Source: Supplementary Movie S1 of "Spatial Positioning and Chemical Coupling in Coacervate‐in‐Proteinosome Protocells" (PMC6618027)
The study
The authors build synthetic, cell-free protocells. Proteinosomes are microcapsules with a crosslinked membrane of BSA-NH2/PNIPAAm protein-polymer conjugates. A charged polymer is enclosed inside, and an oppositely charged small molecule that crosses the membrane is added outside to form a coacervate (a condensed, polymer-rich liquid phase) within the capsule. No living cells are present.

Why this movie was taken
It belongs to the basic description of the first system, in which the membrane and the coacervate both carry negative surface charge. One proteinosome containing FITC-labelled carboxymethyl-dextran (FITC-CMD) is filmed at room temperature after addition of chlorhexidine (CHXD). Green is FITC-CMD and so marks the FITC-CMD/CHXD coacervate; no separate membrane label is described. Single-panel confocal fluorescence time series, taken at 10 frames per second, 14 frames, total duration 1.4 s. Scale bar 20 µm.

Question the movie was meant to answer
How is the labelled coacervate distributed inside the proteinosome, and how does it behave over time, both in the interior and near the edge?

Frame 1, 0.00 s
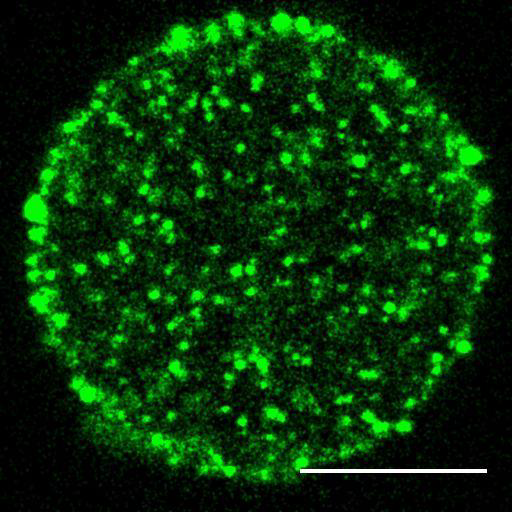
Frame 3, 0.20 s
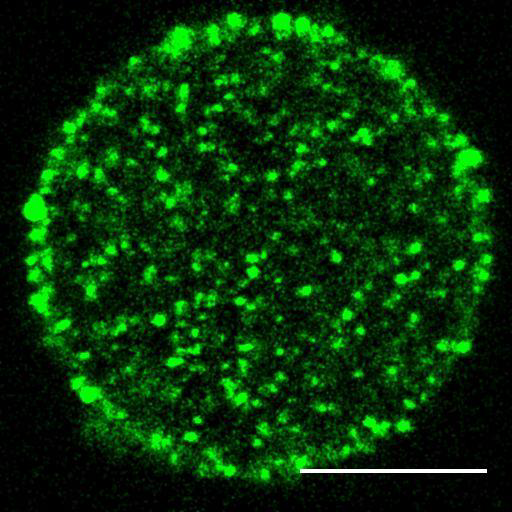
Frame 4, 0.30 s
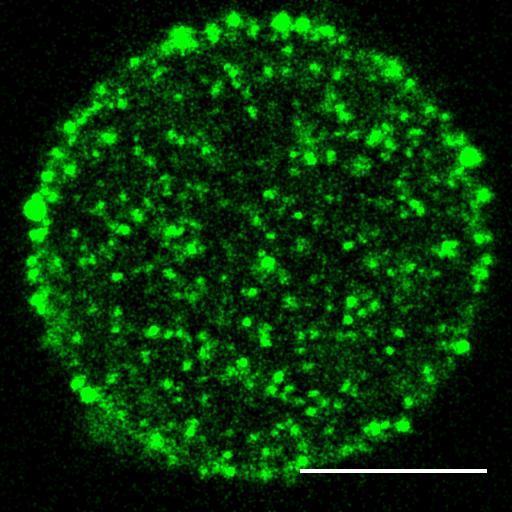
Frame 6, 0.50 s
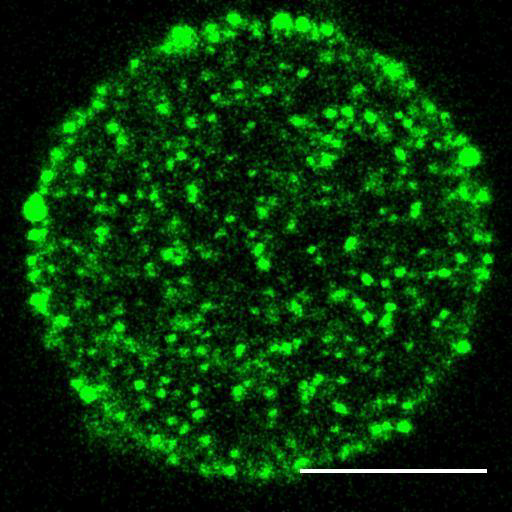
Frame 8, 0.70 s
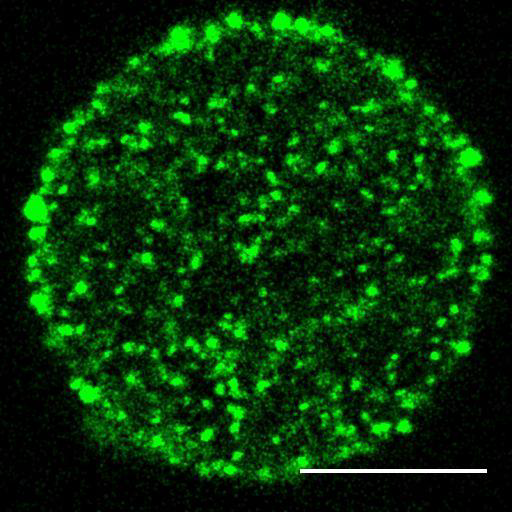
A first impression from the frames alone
Free coacervate droplets do not visibly coarsen despite frequent chances to collide. Seen: interior droplets move about as far per frame as their neighbours are apart, yet they stay small and numerous and no fusion can be demonstrated. Established: uncharged sticky liquid droplets fuse at a diffusion-limited rate. Inference: with very roughly 100-200 droplets in an optical slice 1-2 µm thick, the Smoluchowski rate in water gives a coalescence half-time of a few seconds, and less if the observed fast motion is real mixing. A large barrier per encounter is therefore plausible, from like surface charge, a drug- or polymer-rich skin, or gel-like interiors that touch without merging. The density and slice thickness are guesses, so this is an order-of-magnitude argument. A modest loss could also be hidden by droplets entering and leaving the plane.

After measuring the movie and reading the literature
Charged droplets jostle but stay separate
In one artificial capsule, about 170 to 200 small polymer droplets per image plane move about for 14 frames without measurable merging, as the source paper already reports; charge repulsion is the likely but untested reason.

What cannot be decided comes first. The cause of non-merging is untested here: no movie varies salt or charge, none shows neutral droplets, and none follows one capsule for minutes. The size of any barrier per encounter is not established either.

What is seen is real. In one capsule, all 14 frames hold 168-197 detected interior droplets, with a trend of about -4 ± 4 % and no growth in blob area. Motion is large: the correlation peak broadens as diffusion would, about 1.4 µm rms per frame, roughly one neighbour spacing, while rim material stays put. At the caption's 10 frames per second this is some ten times faster than expected for micrometre droplets, so the true frame interval is in doubt.

One measurement leans the other way. The brightest droplets become fewer, by 13.6 ± 5.7 % per second at the highest threshold. Areas do not grow and overall intensity falls late, so bleaching or focus is the likelier reason, but slow fusion could hide there.

I tested whether so short a movie could show fusion at all. With fusion at every encounter, 18 of 18 simulated runs declined by 26 % or more; without fusion 17 of 18 stayed within about 10 %, and one low-density run fell 27 %. With one encounter in ten fusing, and in some settings three in ten, the decline under caption timing is not cleanly separable. So the first reader's idea of a barrier is plausible, but "large" is unproven, and I withdraw larger factors that I first derived from a check.

Like-charge repulsion is the best explanation, at about 65 %. The droplets measure -16 mV. In the same capsules a sister polymer pair stays separate for 30 days at -33 mV and merges near neutrality. Against this, ATP/PDDA droplets at only +3 mV also appear dispersed after salt, and the methods and bulk sizes imply some fusion. A skin is possible, as in PMC9372540. A gelled interior has one suggestive cluster but no population excess of contacts.

The other movie shows separate droplets at all depths of one capsule but cannot report time.

The paper states the finding: "non-coalesced" droplets "in constant flux", and Fig. 1f appears to show this very capsule. The nearest contrast, PMC6470218, shows fusion within minutes in liposomes. The finding is real, already in print and conventionally explained, so it scores low.

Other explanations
1. Fusion is merely slow (0.1-0.3 per encounter) and the movie too short to show it. About 15 %. For: simulations at 0.1 mostly fall within the scatter of no fusion and bright counts do decline. Against: counts at threshold 100 are flat.

2. Polymer- or drug-rich viscoelastic skin. About 10 %. For: other coacervates resist coalescence through a viscoelastic interface (PMC9372540); the +3 mV case fits a non-charge cause. Untested here.

3. Gel-like interiors that touch without merging. About 5 %. For: one bright central group looks like a doublet in frames 1-3, 6 and 12, identity not established. Against: no contact excess, g = 0.91-1.12 at 1.2-1.8 µm versus 0.93-1.03 in simulation. Close-pair recurrence exceeds the far-lag level only at lags 1-2 (at threshold 210, 17.0 and 9.0 versus 8.0), which diffusing pairs could also give (not simulated).

4. Fusion hidden by exchange through the plane, saturation, or repeated frames. About 5 %. Exchange is included in the simulation; saturation is about 0.5 % of pixels; no frames repeat.

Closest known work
Nearest: PMC6618027 (source, read in full): same droplets, same non-coalescence, and charge-controlled coalescence in a sister system. Left as new: only a weak statement that fusion at every encounter is disfavoured.

PMC6470218 (opened): pLL/ATP coacervates formed by small-molecule entry into liposomes; about 8 droplets fuse to about 2 in 5 min. Similar design, opposite outcome.

PMC9372540 (opened): coacervate droplets stable against coalescence after transfer to deionised water; same phenotype, viscoelastic interface proposed.

PMC11053090 (opened, abstract passage only): the surface governs stability against coalescence; the usual zeta measurement assumes a size-independent mobility, which it finds incorrect for liquid-like condensates.

PMC12548355 (not opened; search abstract): theory that net charge can suppress coarsening.

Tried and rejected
Rate factors of 10 and 80 from a check: withdrawn after the per-encounter, multi-seed test.
Local flow in nine regions: peaks scattered, no coherent direction.
Mean-subtracted correlation: biased; replaced by long-lag baseline.
Coarsening along S2: later slices have brighter, larger blobs (median area 0.13 to about 0.3 µm², then 0.2), but density does not fall; depth and time are confounded.
Possible fusion at frames 3-4 near the centre: two droplets appear again in frame 6; identity not established.
Touching pairs: no contact excess; recurrence at lags 1-2 only.
Row jitter: interior exceeds rim (1.12 versus 0.44 px² at 6 lines), consistent with real motion, but cannot fix the frame interval.

